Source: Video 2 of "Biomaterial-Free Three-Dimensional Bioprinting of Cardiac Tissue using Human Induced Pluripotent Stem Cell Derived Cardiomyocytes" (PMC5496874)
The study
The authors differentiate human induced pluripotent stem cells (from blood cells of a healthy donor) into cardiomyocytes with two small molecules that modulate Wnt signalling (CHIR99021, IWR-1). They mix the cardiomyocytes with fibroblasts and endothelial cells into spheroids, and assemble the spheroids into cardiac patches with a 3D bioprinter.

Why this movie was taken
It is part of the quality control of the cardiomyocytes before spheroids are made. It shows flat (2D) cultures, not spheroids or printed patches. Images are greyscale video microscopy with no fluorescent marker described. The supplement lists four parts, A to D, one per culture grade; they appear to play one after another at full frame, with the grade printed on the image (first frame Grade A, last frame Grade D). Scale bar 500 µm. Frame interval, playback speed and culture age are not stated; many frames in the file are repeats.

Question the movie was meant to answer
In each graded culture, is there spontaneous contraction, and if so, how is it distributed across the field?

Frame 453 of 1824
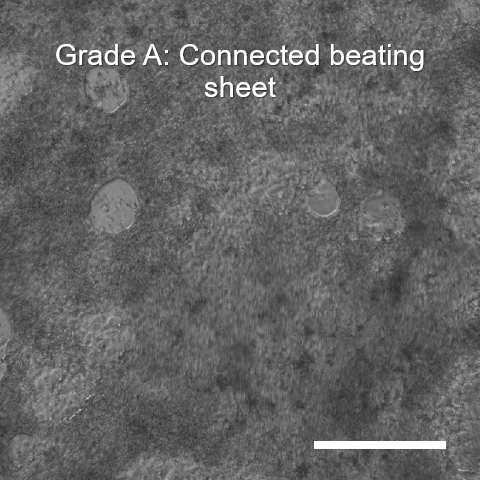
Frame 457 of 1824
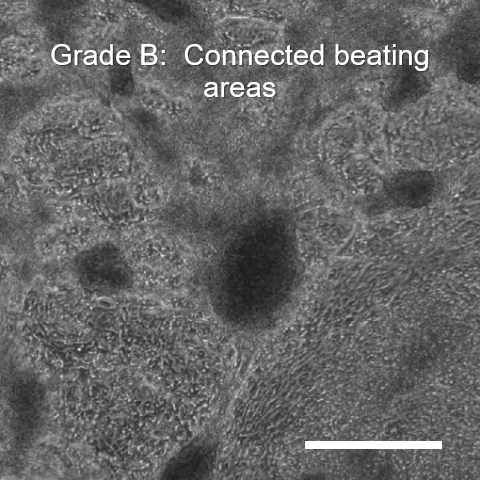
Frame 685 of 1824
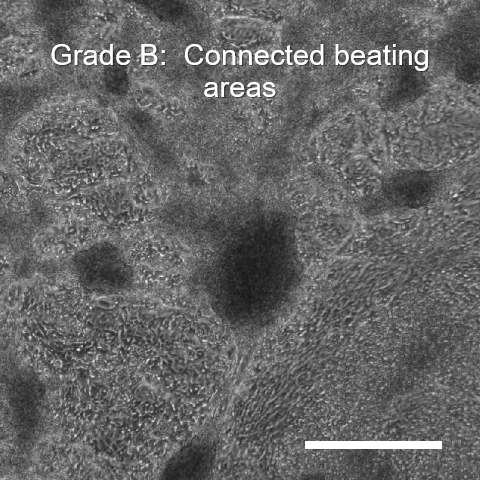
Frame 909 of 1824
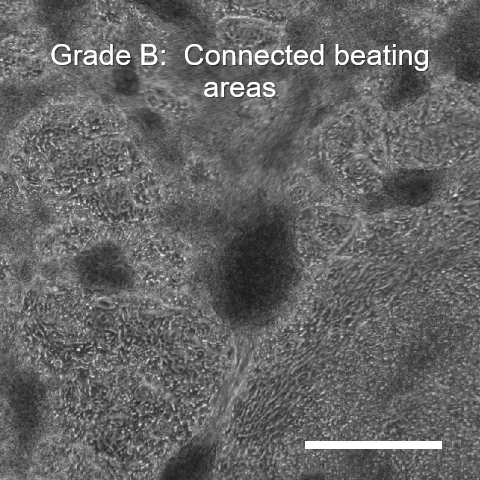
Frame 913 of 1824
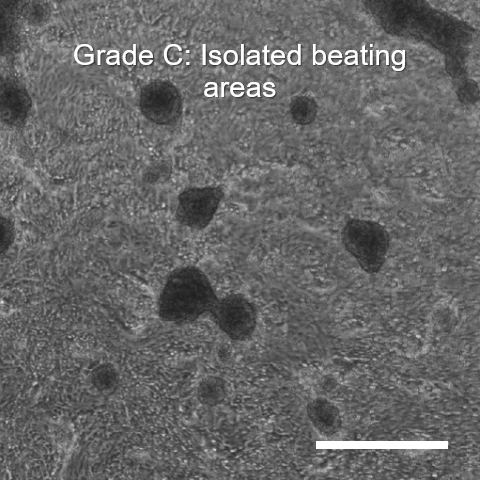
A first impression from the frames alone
Grouped upper beats and even lower beats stay in a 3:3 relation; the pause is shorter than two beat intervals. Seen: upper beats come in threes about 20-24 frames apart, then a pause of about 36-40. The lower tissue beats evenly about every 28, and both fit a cycle of about 84-88 frames repeatedly. The notes read this as a source firing every 21 frames with one impulse in four blocked. Two details matter. The pause is less than twice the usual beat interval, and in Wenckebach-type block (known from heart electrophysiology) progressively delayed conduction gives exactly that, whereas a simple dropped beat gives a pause of about two intervals. Also, both regions make the same number of beats per cycle. So one source beating every 28 frames could drive both, with upper latency changing over a three-beat pattern, and no impulse need be dropped. Mutual locking of two pacemakers is a third reading. Image changes seem to fall every 4 frames, so the pause argument is suggestive only.

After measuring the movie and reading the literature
Two heart-cell areas share a three-beat cycle
In one video of human stem-cell heart muscle, one area beat in threes with a pause and a nearby area beat evenly, yet both made three beats in all five full cycles recorded; what links them was not tested.

The question was whether two beating areas in the grade-B culture share a cycle, and what links them.

What is seen: optical flow shows strong motion above the large mound, weaker motion in the strand and lower-left corner, and a still island between. The upper tissue beats three times and pauses; the strand and corner beat evenly, about every 28 frames. Counts are three and three in 5 of 5 full cycles. Fitted separately, the places repeat every 85.3 to 85.6 frames. Since this is not a multiple of the 4-frame image step, folding gives finer timing. The pause is shorter than two intervals in 5 of 5 cycles at the upper-left and 4 of 5 at the central upper site. No fourth upper contraction is visible, and a loop is unlikely. Locking is not rigid: the first upper beat creeps earlier against the lower one, from 7.4 to 10.7 frames ahead. Grade A shows one regular rhythm and grade D no beat.

What is untested: cause. Voltage mapping, pacing, cutting and a longer recording are needed, and this file cannot supply them.

The first reader's alternative, one lower source driving the upper tissue, has the wrong sign: the delay is longest, about 19 frames, after the longest rest. In the other direction the sign is right, but any steady lower rhythm gives the same slope. A fast upper source with one impulse in four blocked explains the short pause, yet no visible region beats at that rate.

I favour two interacting pacemakers, at about 45%. The upper one would have a period near 23.4 frames, and every third lower beat would reset it silently. A toy oscillator reproduces the three intervals within 0.5 frame, with several free parameters. Across cycles the pause follows lower timing with the predicted slope (0.89 and 1.02), but n is 5 and r about 0.6, which is not significant. Against it, lower motion starts 1.5 frames later than this period needs, and the first upper interval is usually longer than the second.

The source passages and figures I read only label this culture 'connected beating areas' and show a still. Video 1 is a paced patch, so repetition cannot be tested. Phase resetting and N:M locking of iPSC heart tissue are published for imposed stimuli, and local asynchrony for rat monolayers. What remains is one spontaneous case of a known kind, from one field and five cycles.

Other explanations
1. Faster upper source (about 21.4 frames) with 4:3 Wenckebach block (22%). For: short pause in 5 of 5 (upper-left) or 4 of 5 cycles; first interval longer than second in 4 of 5 (upper-left), 3 of 5 (central). Against: no visible tissue follows 21.4 frames (best pixel R2 0.52); it needs a hidden source, and some link is still needed to give equal cycles.
2. Upper leads, lower follows 1:1 with rate-dependent delay (12%). For: delay grows 8.8, 13.5, 19.8 as rest shortens, the correct sign. Against: slope about -1, which any regular lower rhythm gives; upper grouping stays unexplained.
3. One 28.5-frame lower source driving the upper tissue with variable delay (the reader's alternative; 7%). LL-to-upper delays are about 15, 9 and 19; the longest follows the longest rest, opposite to Wenckebach.
4. Re-entry round the still lower-left island (8%). Speed maps suggest the order upper, left edge, LL, strand, upper. Against: LL stays even while the legs vary; LL-to-upper delay is not monotonic with upper rest.
5. Independent rhythms with near-equal cycles (5%): five cycles and the small drift do not fully exclude it.
6. Loop or sampling artefact (1%): checks.
Passive pull may explain the left edge's intermediate timing (about 27/23/36).

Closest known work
Nearest opened: PMC12900431 (passages; 2026). Beating hiPSC-CM spheroids kicked by light; phase response curves, N:M entrainment, modulated parasystole model. Same: human iPSC oscillator responding to periodic kicks. Left as new: two spontaneous areas in one unstimulated dish, equal beat count, one grouped and one even.
PMC8886216 (passages): label-free video of neonatal rat monolayers with small regions contracting out of time with the field. Differs: rat; no shared multi-beat cycle in passages read.
PMC4452796 (passages): rat monolayers, re-entry, several focal sites, pauses between bursts. Differs: no locked neighbours in passages read.
Not opened, search abstracts only: PMC11604727 (group beating in frog heart as origin of Wenckebach periodicity); PMC5797104 (mechanical entrainment and bursting). PMC21500 (cited in a check as bursting calcium rotors): unavailable.

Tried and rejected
PCA of raw intensity mixed regions; flow was used. Divergence maps were too noisy for onsets. Search for a 21.4-frame region: none. Beat jitter, upper against LL: r=0.22, n=15, no driver shown (upper with upper-left 0.88, LL with strand 0.64). Per-cycle reset test: right slope, n=5, not significant. The by-eye LL onset of 61.5 was replaced by a measured 62.5, a slightly worse fit. Re-entry ranked low. First toy run gave no output, replaced by a check. Grade C timing failed because of a registration jump near frame 960.

